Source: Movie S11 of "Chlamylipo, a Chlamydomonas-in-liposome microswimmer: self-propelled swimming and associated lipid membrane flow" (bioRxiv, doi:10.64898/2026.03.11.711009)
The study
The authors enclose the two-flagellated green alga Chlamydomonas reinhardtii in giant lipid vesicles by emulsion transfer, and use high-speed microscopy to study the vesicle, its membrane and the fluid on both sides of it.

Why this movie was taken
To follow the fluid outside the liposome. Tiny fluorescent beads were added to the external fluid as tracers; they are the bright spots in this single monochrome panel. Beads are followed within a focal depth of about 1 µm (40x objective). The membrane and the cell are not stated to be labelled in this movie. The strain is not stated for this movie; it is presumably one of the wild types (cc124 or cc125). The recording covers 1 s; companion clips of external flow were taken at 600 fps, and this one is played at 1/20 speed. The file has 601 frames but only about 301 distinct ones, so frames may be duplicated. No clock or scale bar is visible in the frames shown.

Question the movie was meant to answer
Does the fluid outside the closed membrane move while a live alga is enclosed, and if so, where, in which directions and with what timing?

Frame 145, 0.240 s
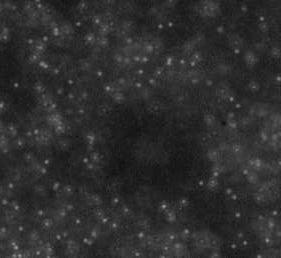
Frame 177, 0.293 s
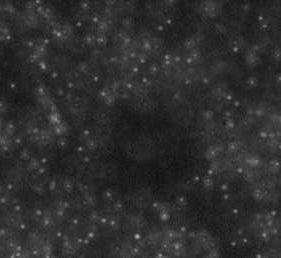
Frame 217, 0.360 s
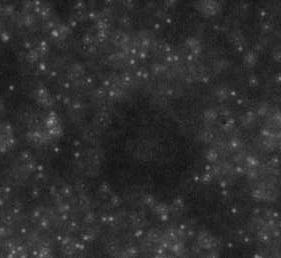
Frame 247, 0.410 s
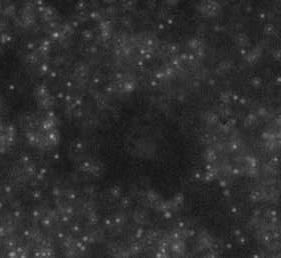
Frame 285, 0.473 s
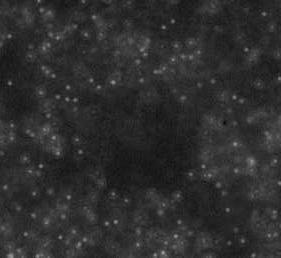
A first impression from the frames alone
Flank flow alternates between both streams running to the front and both running to the rear, which fits a divergence-free, two-fold membrane flow turned past the focal plane by a rolling cell. Frames: water on the upper edge and the clump-side flank runs toward the leading shoulder near 0.29, 0.47, 0.76 and 0.97 s. It splits and runs rearward near 0.88 s, with one-sided states between (0.41, 0.617 s). Established: a bilayer barely changes area, so a nearly spherical vesicle cannot slide front to back equally on all sides; a rearward band must be paid for by a forward band elsewhere. Inference: two flagella would pull two meridians of membrane rearward while the two between them return forward. As the cell rolls, one focal plane would cut rearward and forward bands in turn, twice per roll. This would explain both the roughly 4 Hz reversal and the sign change, with no change in stroke. The alga's two-fold symmetry would then be printed on the outside water. The one-sided states are not explained by this simple form.

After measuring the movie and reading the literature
Outside water flow reverses as enclosed alga rolls
In one recorded bubble with a live alga inside, the water along both sides ran forward and then backward about four times a second, which the source paper already reports and explains by the alga's two-armed push turning as it rolls.

What is seen is water, in one vesicle, for one second. Bead tracking shows that the first reader's main observation is right. Water on the upper edge and on the opposite flank runs together toward the leading end, then together toward the rear, at about 4 Hz. Over nine half-cycles the two sides agree in mean direction nine times, although in about a fifth of frames they momentarily differ. Distant beads move far less and the background hardly drifts. The reader's "one-sided" states at 0.41 and 0.617 s are wrong: both sides run rearward. True one-sided moments occur near 0.207 and 0.457 s, and the flank lags slightly.

What is not seen is the cause. The proposal is that two flagella drag membrane rearward, that the membrane must return forward between them, and that rolling turns this pattern through the focal plane. It needs a roll marker, simultaneous planes and a membrane tracer in the same vesicle; none exists here. Tests that could be run favour it. Rocking of the whole vesicle should move water radially as much as tangentially; at 4 Hz the amplitudes are 8 and 104 px/s. A one-fold push should put the sides in opposition, and it does not. The stroke-scale motion also changes sign with the slow flow: stroke rhythm is 40.6 Hz, but the tangential signal lies at 36.4 and 44.9 Hz, and its sign follows in nine of nine half-cycles (r 0.95, surrogates at most 0.88). That is imperfect: phase steps range from 92 to 183 degrees and radial references agree less well. A 4 Hz change of gait without roll remains possible.

There is no independent repeat. S9 and S10 match this recording. My tracking in S8 and S12 did not recover 4 Hz reversal, though the S12 body wobbles at 4.5-4.75 Hz, about twice its published 2.2 Hz roll.

The paper contains the finding. It reports the 4 Hz external motion, explains the doubling by two flagellar passes per turn, derives forward return from incompressibility, and maps four vortices. Figure 4 plots the external reversal, with plane names that conflict with Figure 5. Figures S3 and S4 show domains going back and forth in a swimmer, and S5 shows them still without a cell. The published version agrees. What is left is the stroke-phase reversal, expected from that model and seen once.

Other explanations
(1) Stroke gait alternates at 4 Hz, driving net forward then net rearward flow without roll: not excluded by S11, since roll is unseen; the regular period and sign-following stroke argue against it; about 10%. (2) Whole-vesicle rocking: tested, radial 8 vs tangential 104 px/s at 50-90 px, so it cannot be the main cause; but at 90-120 px radial reaches 18 vs 59 px/s and correlates 0.77 with the slow flow, so a small rocking part may exist; 2%. (3) One-fold pattern from unequal flagella or tilted axis: would oppose the two sides; at most a minor addition for the lag and one-sided moments; 5% as main cause. (4) Rigid spin in the image plane: rotation SD 17 vs fore-aft 70 px/s; 2%. (5) Drift, focus or tracking artefact: far beads still, result stable to 8 px centre shifts; 1%.

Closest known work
Nearest: PMC13333194, opened by passages, the published version of the source: same 4 Hz external reversal, two passes per roll, incompressible return flow, four vortices. New beyond it: only the stroke-phase reversal in one vesicle and the correction of the reader's times. PMC12931262, opened: spinning magnetic particle inside a fluid vesicle gives dipolar membrane flow as for one tangential point force; no two-fold roll. PMC7617974, opened by passages: free Chlamydomonas rolls at 1-2 Hz; no vesicle. PMC9407364, PMC7892747, PMC8860840: search results only, not opened: bacteria in vesicles, and squirmer-in-drop theory.

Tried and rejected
Stroke correlation 0.948 with flow energy as phase reference: circular, replaced by fixed clock and surrogates. The 9-of-9 stroke sign uses a clock frequency (40.8 Hz) and overall sign chosen to fit, so it is not independent of the 0.95 correlation. Automatic disc fit unstable after 0.55 s. S8 script failed once, rerun glare-limited with 1-7 Hz mixed peaks. S12 automatic domain tracking noisy, peaks 1-9 Hz; authors tracked by hand. No clear 2 Hz odd mode in side signals.

